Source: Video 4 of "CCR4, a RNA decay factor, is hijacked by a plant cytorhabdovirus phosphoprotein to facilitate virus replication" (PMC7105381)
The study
The authors look for host proteins that bind the phosphoprotein (P) of Barley yellow striate mosaic virus (BYSMV), and test what barley CCR4 (HvCCR4), an enzyme that shortens mRNA poly(A) tails, does in infection of plants and of the planthopper vector.

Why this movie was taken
It is part of the experiments on where P and HvCCR4 are in living cells. Nicotiana benthamiana leaves were agroinfiltrated to express both proteins transiently; no whole virus is described for this movie. Green is GFP-P (viral P protein); red is HvCCR4-mCherry; yellow is where green and red overlap. A faint blue-cyan signal is also visible; the paper does not say what it is. Single panel, merged channels, confocal microscope, epidermal cells, 2 to 3 days after infiltration. The printed clock runs from 0 to about 3 min 15 s (methods give 3 s per frame for videos, which does not quite match). Scale bar 20 µm.

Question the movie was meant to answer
Where are P and HvCCR4 in the cell relative to each other, and how does their distribution behave over time?

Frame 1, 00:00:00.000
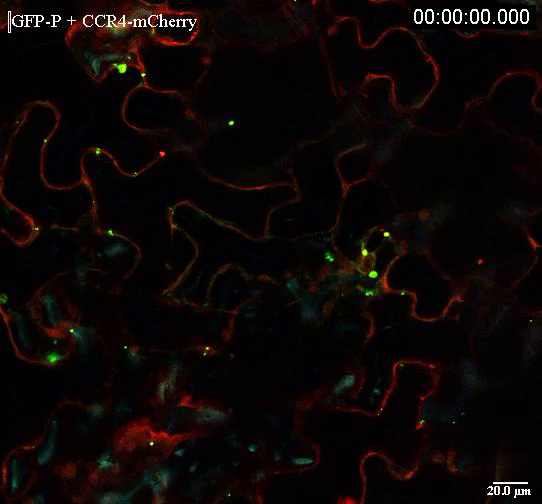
These are leaf epidermal pavement cells, whose interlocking lobes each hold a large central vacuole that presses the cytoplasm into a thin layer along the wall. CCR4 normally shortens mRNA poly(A) tails in the cytoplasm and, in other eukaryotes, can gather with other decay factors in P-bodies. Rhabdovirus P is a polymerase cofactor that binds nucleoprotein, and BYSMV P expressed in these leaf cells is known to form liquid-like granules that recruit viral N and L proteins [PMC8887900]. With no whole virus described here, any bodies that form would reflect P, HvCCR4 and host factors rather than replicating virus. The experiment asks whether the two proteins share these bodies, and how the bodies behave.

At time zero, HvCCR4-mCherry is spread through the cortical cytoplasm, tracing the lobed outlines and filling thicker cytoplasmic pools. GFP-P is mostly concentrated in discrete bodies, from about a micrometre to several micrometres across, lying in or beside that cytoplasm. Many contain both proteins, including the cluster around a cytoplasm-rich region near the centre. Others are dominated by P, and a couple of spots show HvCCR4 with little P, so sharing is partial. Overlap at this resolution cannot prove binding. The unidentified signal forms blurred patches mostly 4-18 µm long, many too large for single plastids; wall autofluorescence is one guess. One frame cannot yet show whether the bodies move or exchange material.

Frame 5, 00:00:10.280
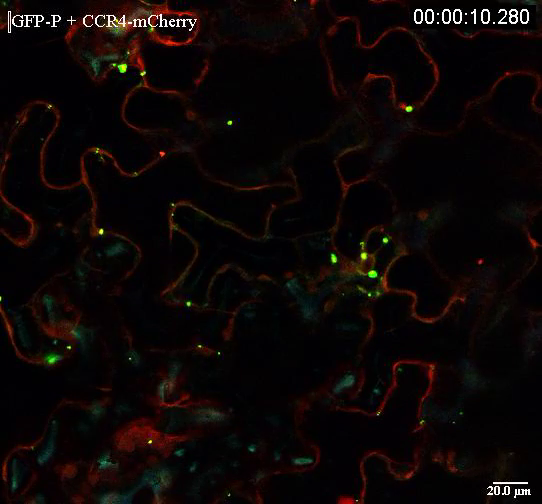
The P bodies are being carried around in the cytoplasm, and some move much more than others. Within about 10 s a large body containing both proteins appears at a cell edge that was empty before, another appears along a lobe near the centre, and one leaves a lobe tip on the other side of the leaf area. Bodies this size probably travelled through the cortical layer or from another depth into the optical section, rather than assembling on the spot. Two neighbouring small bodies now seem to lie about 10 µm apart, which suggests speeds up to roughly 1 µm/s if they are the same pair. In other plant cells, myosin-driven streaming along actin gives such speeds, but this movie does not test that.

The largest P bodies and two HvCCR4-rich spots barely move, so they may be tethered or sit in quieter cytoplasm. The loose P cluster near the centre is now more compact, through either merging or a change of focus. HvCCR4 remains mostly in the cortical cytoplasm.

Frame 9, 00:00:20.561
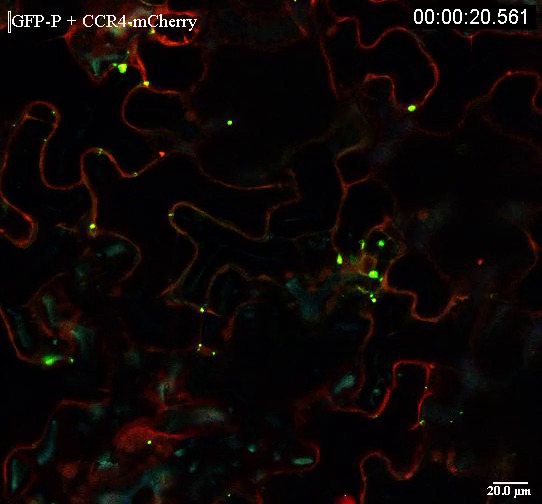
P bodies keep travelling along the thin cytoplasm, mostly by short slides. One body to the left of the central cluster appears to have moved about 8 µm along its cell edge, to where a faint HvCCR4-containing strand now runs toward another P spot. Two others, near the left and upper-left cell junctions, shifted roughly 5-6 µm. If these are the same bodies, their net speeds are about 0.5-0.8 µm/s, which fits transport by streaming cytoplasm. The strand is probably a thread of cytoplasm that could carry bodies, though none is seen crossing it.

A bright body has gone from beside the HvCCR4-outlined round structure in the centre, possibly a nucleus with its surrounding cytoplasm. It may have left the optical section; the nearest large body does not clearly grow, so fusion has little support. An isolated P body and both HvCCR4-rich spots hold position, so movement differs locally. HvCCR4 stays mainly cortical, and several moving bodies still carry both signals.

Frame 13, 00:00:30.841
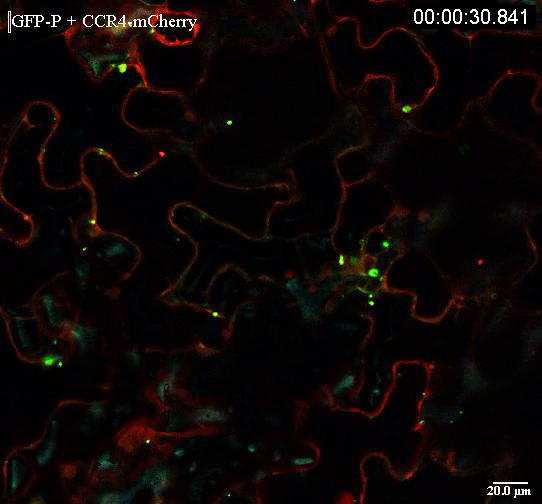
Cytoplasmic transport keeps redistributing the P bodies while HvCCR4 stays mainly in the cortical layer. The body left of the central cluster, still carrying both signals, has probably slid another 8 µm or so along its cell edge, about 0.8 µm/s, so its motion is sustained rather than a single jump. The strand below it is no longer visible, and neither are the P spots at its far end, although an HvCCR4-rich pool remains there. That fits a short-lived cytoplasmic strand that was remodelled or left the optical section; dissolution of the spots cannot be ruled out.

In the central cluster, bodies shift only 1-3 µm and remain separate. At the lower-left edge, a small P body now lies about 7 µm nearer a large one, if it is the same body, but they have not visibly fused. The isolated P body and both HvCCR4-rich spots still hold position. Cytoplasmic flow thus brings bodies together and separates them, with no clear exchange of P or HvCCR4 so far.

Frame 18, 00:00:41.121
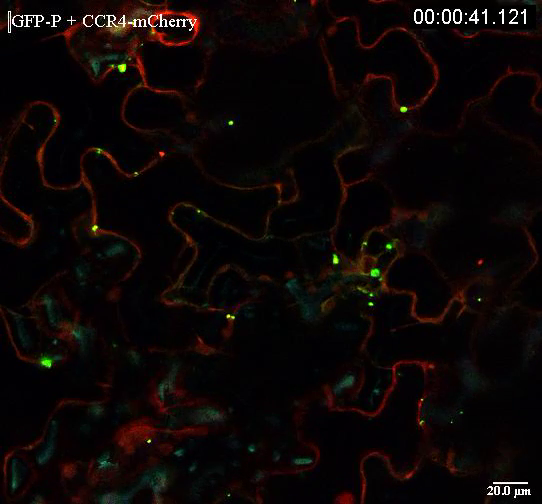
Cytoplasmic transport continues, and it now brings some P bodies close enough to touch. The body left of the central cluster has probably moved another 8 µm or so along its cell edge, again about 0.8 µm/s, to the cell corner. It is now a touching pair, with both proteins in each part. A second body may have caught up or risen into the optical section, or one body may have split or turned to show two parts.

At the lower-left edge, the small P body is no longer separate from the large one, which looks more compact. This is the best candidate for fusion so far, but the small body could equally be hidden behind it or out of focus.

New small P spots along a lobe and near the right-hand cell corner probably drifted into view. Bodies in the central cluster shift only 1-4 µm, while the isolated P body and both HvCCR4-rich spots stay put, so movement remains local. HvCCR4 is still mainly cortical.

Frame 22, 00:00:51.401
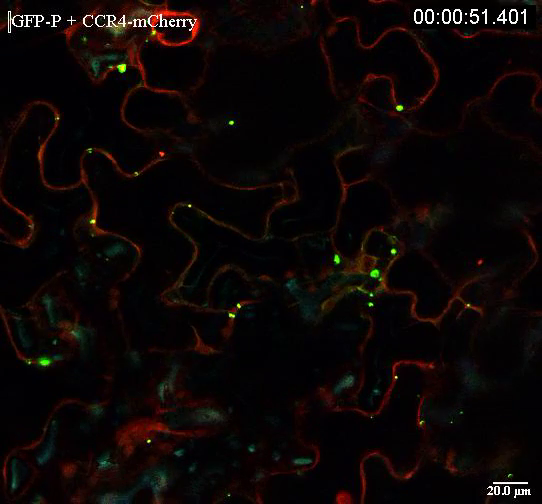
P bodies touch and part again without clearly merging, so contact alone does not make them coalesce on this timescale. At the corner left of the central cluster, bodies carrying both proteins now lie about 7 µm apart, one farther along the adjoining edge. The nearer one still looks two-part, so either the pair separated or a further body arrived. At the lower-left edge, a small body again lies about 9 µm from the large P body, but now on its opposite side. If it is the same one, it has slid past the large body in its original direction at about 0.9 µm/s, so the earlier loss of separation was a passage rather than fusion. The large body has become spindle-shaped, through deformation, rotation or a focus change.

Transport continues: a body moved about 6 µm toward a lobe tip, and another probably moved 7 µm to a junction of HvCCR4-filled strands near the right-hand corner. A thin strand now extends farther from an HvCCR4-rich pool below the pair, consistent with ongoing cytoplasmic remodelling. The isolated P body and both HvCCR4-rich spots remain fixed.

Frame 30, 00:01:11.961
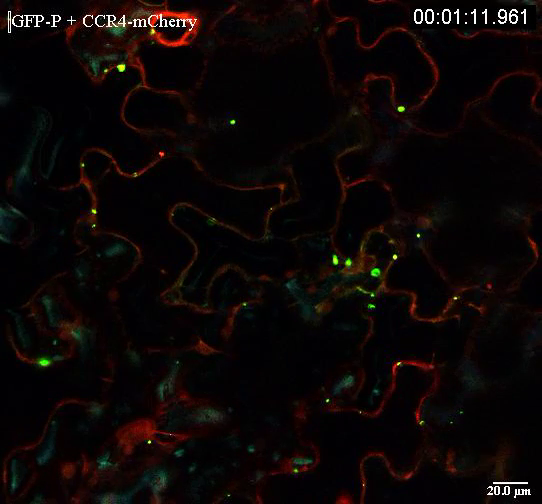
One whole pavement cell abruptly changes while its neighbours stay the same. The far-left cell loses its lobed HvCCR4 outline within about 10 s, with HvCCR4 signal over that area falling by roughly 60%, and lobe-shaped unidentified signal appears in its place. Neighbouring outlines neither dim comparably nor shift, so a field-wide focus change is unlikely. The cell may have lost turgor or collapsed, or its surface may have moved out of the optical section; nothing here reports viability.

Elsewhere P bodies keep meeting and parting as the cytoplasm streams. At the left junction, two unequal bodies carrying both proteins touch, then sit about 8 µm apart. A faint spot remains at the smaller body's earlier place, so a third body may be involved. Beside the central cluster, a large P body broadens and then lies next to a second one about 7 µm away; a hidden neighbour may have separated or risen into view, though splitting is possible.

Near the central lobe tip, a compact P body is lost and a broader, faint one appears about 19 µm away. A different body entering the section is as likely as transport at nearly 2 µm/s. The right HvCCR4-rich spot, fixed until about 1:02, now lies about 14 µm away; if it is the same spot, its earlier stillness was not permanent tethering. The left one stays put.

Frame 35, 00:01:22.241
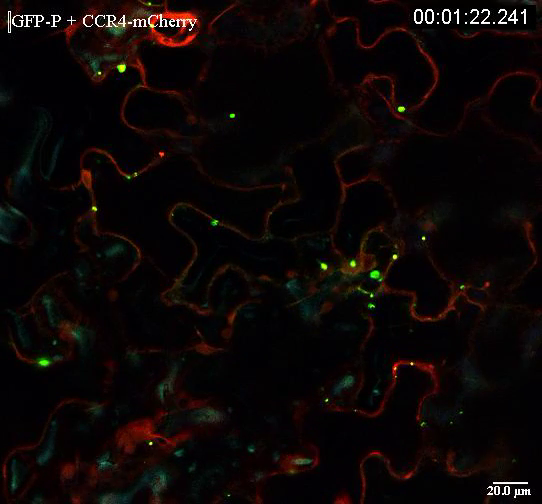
Cytoplasmic movement is now pulling neighbouring P bodies apart. Beside the central cluster, the two large P bodies go from about 7 to 17 µm apart, mostly because the outer one moves away. Each stays compact and neither disappears into the other, so two persistent, separately carried bodies fit better than a new split. On the HvCCR4-rich edge below, a body carrying both proteins is replaced by two spots about 10 µm apart and a fainter third. A touching group may have dispersed, but with images about 10 s apart, new arrivals are possible.

The isolated P body moves about 4 µm, so its earlier stillness was not permanent anchoring; the left HvCCR4-rich spot still holds. The far-left cell has not regained its HvCCR4 outline, so its loss was not a momentary focus flicker.

HvCCR4 also reveals cytoplasmic remodelling: a pool fills the upper end of the left-hand junction, and a strand reaches the large P body at the upper-right lobe. That body stays put, so a nearby strand does not guarantee transport. The small P spot beside the largest central body, seen earlier and dim at 1:12, brightens again; the two still look separate, so it is a neighbour rather than a protrusion from the large body.

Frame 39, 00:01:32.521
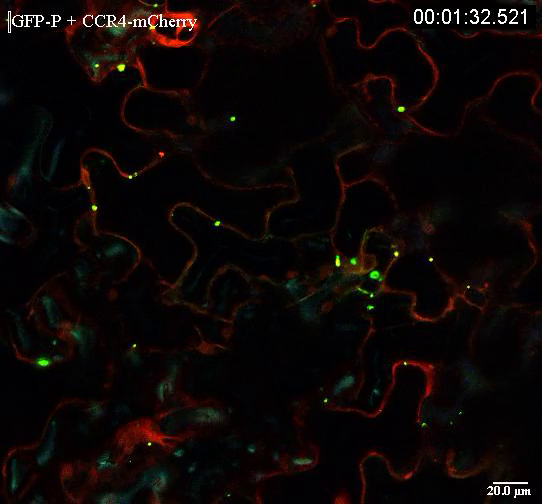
Cytoplasmic transport reverses locally, so P bodies that separate can be brought back together. Beside the central cluster, the outer of the two large bodies has returned, closing the gap from about 17 to 9 µm while its partner barely moves. It now looks elongated, with less HvCCR4 at one end. This could be two touching bodies, stretching, or smear from movement during the scan, so it does not show fusion or unmixing.

To the right, a body carrying both proteins has probably moved about 13 µm along a faint HvCCR4-containing strand, averaging 1.2 µm/s. That is stronger evidence that cytoplasmic strands can carry bodies, although the upper-right lobe body remains still.

The largest central body shows a small off-centre P-poor patch, under about a micrometre wide; most of it is uniformly bright, so it looks like a body with a small inclusion or dent rather than a hollow shell. HvCCR4 stays mainly cortical, but its pool at the left junction narrows and another below the central lobes thins into a strand, as cytoplasm redistributes or shifts in depth.

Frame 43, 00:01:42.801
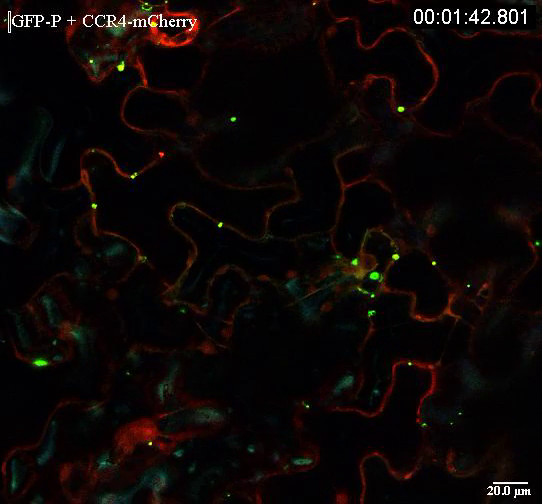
Streaming cytoplasm is still building and dismantling routes through the cells. A thin HvCCR4-containing strand, nearly 30 µm long, now spans from the right-hand junction to the lobe below, while the thick cytoplasm on that lobe's shoulder thins. Cytoplasm may have flowed into the strand, or the strand may have entered the optical section; no P body is seen on it yet. A similar strand, about 25 µm long, has formed below and left of the central lobes, with a faint P spot near one end.

Beside the central cluster, the outer large P body is gone, leaving a faint spot. Its partner becomes angular but not clearly larger, so departure or a depth change fits better than fusion. A body across the round HvCCR4-outlined structure brightens and enlarges, perhaps by rising into focus or gaining a neighbour.

Transport is uneven: the body that had just travelled about 13 µm moves only 2-3 µm. Near the right junction, a nearly stationary small body still carries both proteins although adjoining strands shift away; its HvCCR4 signal falls by only about a quarter, too little in so small a spot to show HvCCR4 leaving.

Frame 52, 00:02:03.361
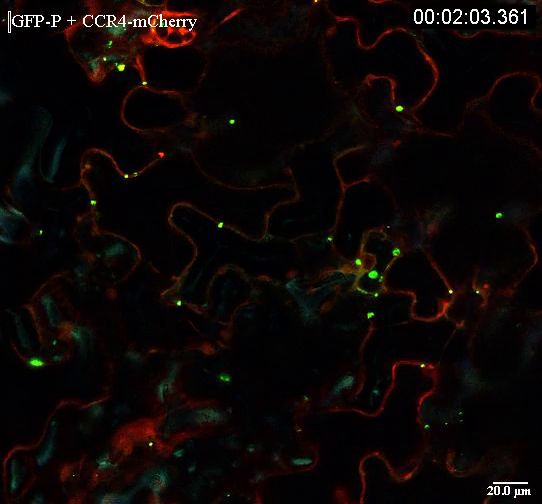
Streaming cytoplasm is now carrying single bodies steadily over long distances. The body on the strand right of the central cluster, which had slowed earlier, travels about 19 µm to the right-hand junction, at roughly 0.8 and then 1 µm/s, still carrying both signals. HvCCR4 also fills its route more strongly, as expected if cytoplasm flows there too. On the strand below and left of the central lobes, a P body sits at the far end at 1:53 and is gone 10 s later, so that strand may carry bodies as well.

A body at the right cell edge probably moves about 28 µm, near 1.4 µm/s. It appears mostly P at first, then clearly both proteins, then with HvCCR4 about 40% lower as it leaves the HvCCR4-lined edge and becomes broader. The changes may come from nearby cytoplasm, depth or exchange. The small body near the junction brightens in HvCCR4 after shifting about 6 µm beside a strand, so part of its signal is probably adjoining cytoplasm.

The body across the round HvCCR4-outlined structure becomes broader, dimmer and patchy, either by loosening or sinking out of focus, unless a different one arrived. The largest central body and the left HvCCR4-rich spot barely move.

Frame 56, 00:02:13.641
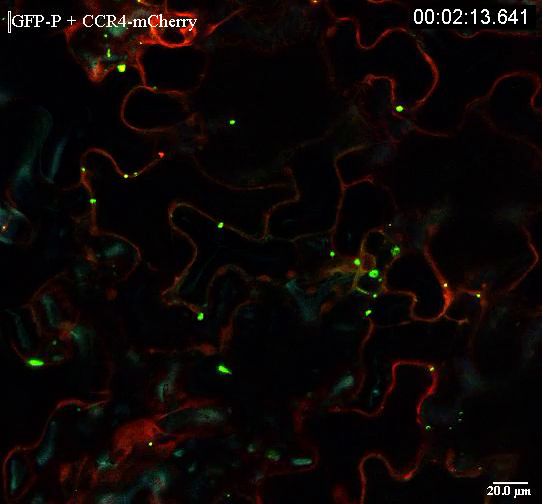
Cytoplasmic flow brings a large P body into view below the central lobes. It was only a faint, diffuse patch about 5 µm away at 2:03 and absent at 1:53, and is now bright, spindle-shaped and several micrometres long, with little HvCCR4. Arrival from another depth is far likelier than assembly of so large a body within 10-20 s.

Elsewhere, streaming keeps rerouting P bodies. One moves about 8 µm (0.8 µm/s) off the HvCCR4-lined edge toward the central cluster, probably on a cytoplasmic strand too faint to follow clearly. At the corner left of the cluster, a body probably travels about 14 µm, near 1.4 µm/s, though the larger P-rich one now there could be a different arrival. Along the HvCCR4-rich edge below, another body moves about 5 µm to the corner and keeps both signals.

HvCCR4 strengthens in the cytoplasm feeding the right-hand junction, while the nearly 30 µm strand below it is lost from view, consistent with cytoplasm being redirected or a change of depth. The P body at the right edge also disappears, probably by leaving the optical section. The body across the round HvCCR4-outlined structure looks patchier and dimmer. The left HvCCR4-rich spot still holds.

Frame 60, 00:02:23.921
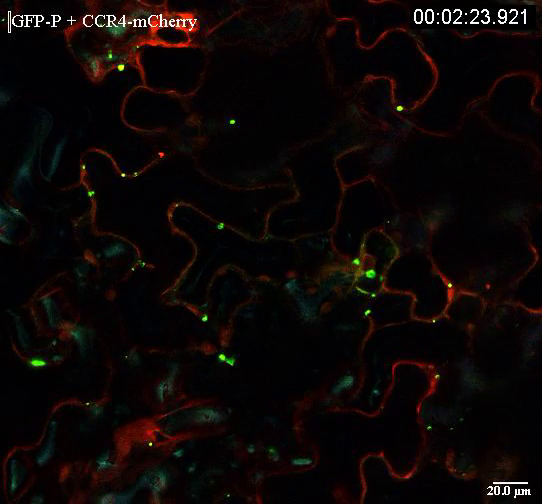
Cytoplasmic streaming again shifts bodies unevenly, and the shape of P bodies changes as they move. The spindle-shaped P body below the central lobes shifts about 6 µm and is now two touching parts, one round and one angular. It may be starting to split, or two bodies packed together may have turned apart; a new arrival is also possible.

On the lower-right lobe, a body with both signals travels about 6 µm around the shoulder (0.6 µm/s), where HvCCR4-filled cytoplasm has thickened. The patchy body across the round HvCCR4-outlined structure fades to a faint diffuse glow in the same place, as expected of a body sinking below focus. The body approaching the cluster is lost, while small P spots appear along a left lobe. Movement in depth explains these changes more simply than dissolution and new assembly.

Near the right junction, a body with both signals is lost. The right HvCCR4-rich spot, about 8 µm from it and dimmed 10 s earlier, is bright again; it was there before the loss, so it is not that body stripped of P. The small P-poor patch in the largest central body is now less distinct, so its appearance may depend on focus or orientation.

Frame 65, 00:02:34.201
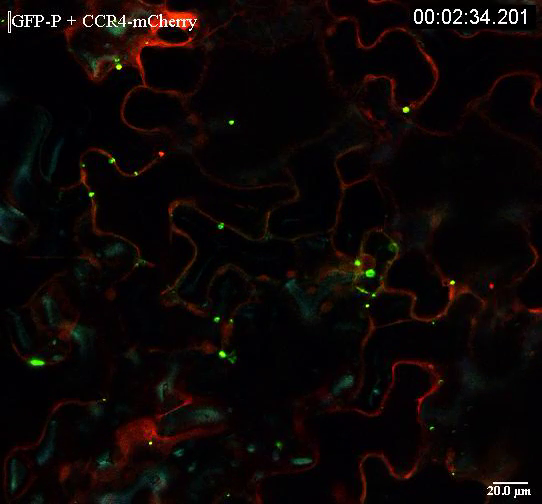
Cytoplasmic streaming continues, and the two-part P body below the central lobes is losing its compact form. Its round part holds position and stays bright, while the angular part becomes dimmer and ragged, as if made of several small pieces. P may be dispersing there, or a loose group of bodies may be spreading or leaving focus; the round part does not clearly grow, so absorption has little support.

Just above it, a P body probably moves 6-7 µm from the end of one HvCCR4-rich strand toward another, where a smaller P body has appeared. Along the lower-left edge, a small body with both signals travels about 9-10 µm, near 0.9 µm/s. Two bodies in the upper-left cytoplasm close from about 9 to 4 µm and now lie against each other, the smaller with less HvCCR4 relative to P; they have not fused.

The upper-right lobe body now shifts about 4 µm, so its earlier stillness was not permanent anchoring. The diffuse glow on the edge of the round HvCCR4-outlined structure strengthens into a faint, patchy P body, which favours movement in depth over dissolution if it is the same one.

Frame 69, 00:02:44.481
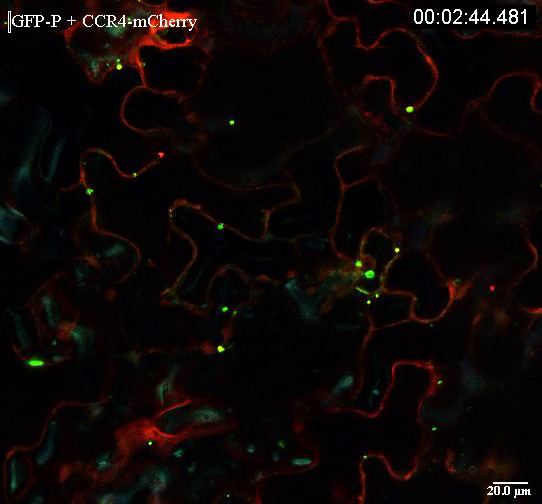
Cytoplasmic flow continues, and the two-part P body below the central lobes has lost most of its ragged part, leaving a faint thread. The round part has not grown; it looks slightly smaller and has shifted about 3 µm toward an HvCCR4-rich pool. Its HvCCR4 signal relative to P has about doubled within 10 s, while P stays similarly bright and the cytoplasm immediately around it stays dim. Overlying cytoplasm therefore explains the gain poorly; recruitment of HvCCR4, a turn that exposes a richer part, or a different body taking its place remain possible. P dispersal remains possible for the ragged part, though loss from the optical section is simpler.

Just above, two P bodies shift about 7 and 5 µm in roughly the same direction, as expected if one stream carries both.

On the round HvCCR4-outlined structure, a compact body with both signals replaces the faint patchy one, while the body at the right-hand junction gives way to a faint ring. Such broad, patchy or ring-like appearances therefore probably depend partly on focus, unless these are different bodies. Both HvCCR4-rich spots hold.

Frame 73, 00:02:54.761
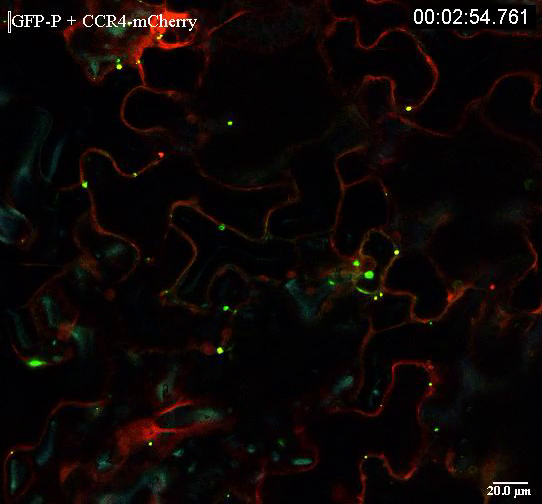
Cytoplasmic flow persists but is patchy. Two small bodies below the central cluster close from about 6 to 3.5-4 µm, still separate, and the body at the left junction moves about 5 µm along its edge. The pair below the central lobes has almost stopped, so its earlier shared drift was brief.

The round body beneath that pair is compact, barely moves, and keeps its raised HvCCR4 signal while its immediate surroundings stay dim. The gain is thus more than a momentary overlap and is not explained by the HvCCR4-rich pool several micrometres away. On the lower-right lobe, a small body with both proteins lies about 5 µm from its previous place, on the HvCCR4-lined edge and somewhat richer in HvCCR4; proximity could explain so small a change.

HvCCR4 still outlines a roughly 30 µm strand from the thick cytoplasm below the left junction, seen there for about 20 s, so some strands outlast single images. Another strand reaches the stationary right HvCCR4-rich spot. Small spots with both signals appear there and along several edges, probably delivered by flow or movement in depth.

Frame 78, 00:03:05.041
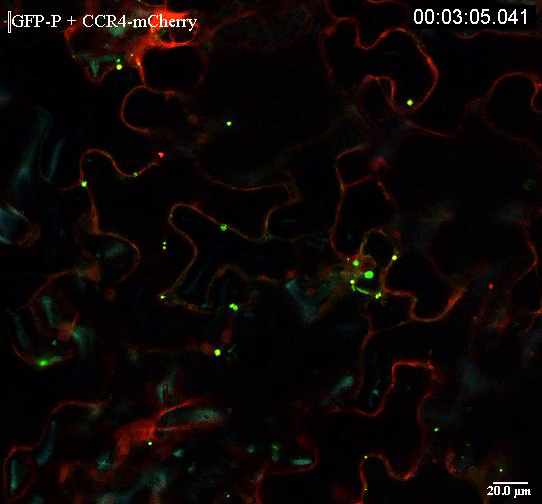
Cytoplasmic flow continues to sort bodies into new neighbourhoods. Left of the central lobes, two closely spaced small bodies carrying both proteins appear in a region with no visible HvCCR4-lined edge. They may have come from a faint spot about 12 µm away, or risen into view. Similarly, the upper-right lobe body keeps about nine-tenths of its HvCCR4 signal after shifting about 4 µm off the edge. HvCCR4 signal away from bright cytoplasm supports genuine HvCCR4 content in some P bodies, although an unseen, out-of-focus strand could run beside the small pair.

Below the central cluster, a bright body with both signals now lies at the end of the straight, rod-like structure carrying P and HvCCR4 there. It probably moved about 12 µm from a fainter P spot.

Below the central lobes, two P bodies about 5-6 µm apart now touch, still as two lobes, and the two small bodies beneath the central cluster are scarcely separated; neither proves fusion. The large lower-left P body shrinks and dims, through rotation, movement in depth or loss of P.

The HvCCR4-rich pool at the right junction thins and its strand vanishes, yet the right HvCCR4-rich spot barely moves, so that strand was not needed to hold it there.

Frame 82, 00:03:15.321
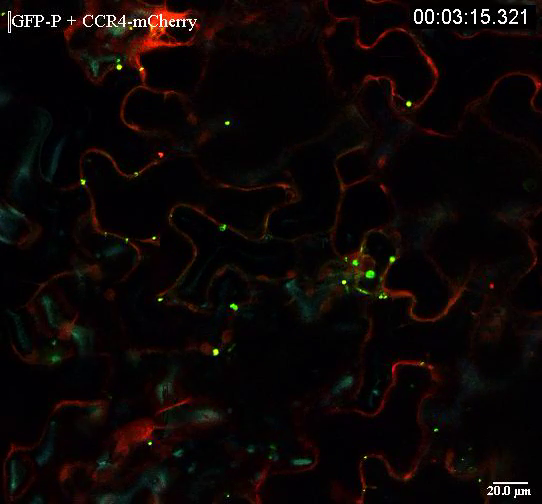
Streaming cytoplasm probably carries the two small bodies left of the central lobes out of what looked like empty space. They are gone, and three small bodies carrying both proteins now sit nearby, two along the HvCCR4-lined edge and one on a short new HvCCR4-containing strand, about 7 µm from the old position. Such a strand could have run unseen beside the pair before.

The compact lower-left P body is gone, leaving only a diffuse P glow around a patch of the unidentified signal that was already there, about 7 µm away. Departure from the optical section is simplest, because the glow is blurred as out-of-focus light would be, though loss of P remains possible. The touching bodies below the central lobes stay two-lobed, so they have not rounded up within 10 s of contact. In the upper-left cytoplasm, the pair that came together at 2:34 is still side by side about 4 µm centre to centre, and its smaller member remains poorer in HvCCR4. About 40 s of close contact has thus produced neither fusion nor visible evening-out of HvCCR4.

The largest central body and both HvCCR4-rich spots hold. Across the movie, P remains mostly in mobile bodies, many sharing HvCCR4 signal, while HvCCR4 remains largely cortical; binding and exchange are untested here.

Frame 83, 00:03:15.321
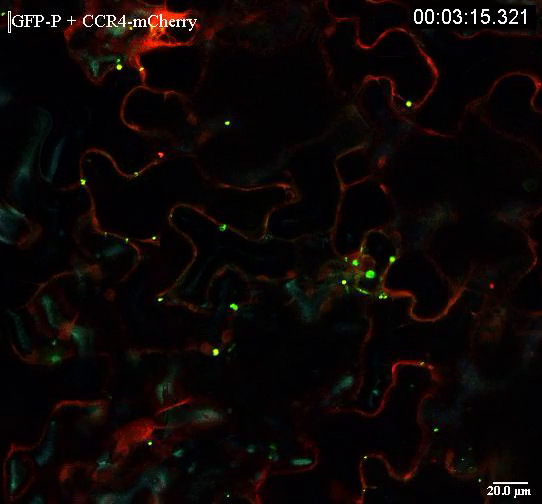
The system shows no new behaviour here, because the printed clock has not advanced and every P body, HvCCR4-rich spot and cytoplasmic strand is exactly where it was. With bodies moving at around 1 µm/s until now, even a few seconds would have displaced some of them, so this is the last time point held on screen. It does not mean that streaming has stopped, or that the touching P bodies below the central lobes have stayed unfused for any longer than already noted.

The answer to the experiment's question is therefore unchanged: P is mostly in discrete bodies, many carried through the cytoplasm and many overlapping HvCCR4 signal, while most HvCCR4 remains cortical. Whether P recruits HvCCR4 into these bodies would need a control expressing HvCCR4 without P, and exchange could be tested by photobleaching.

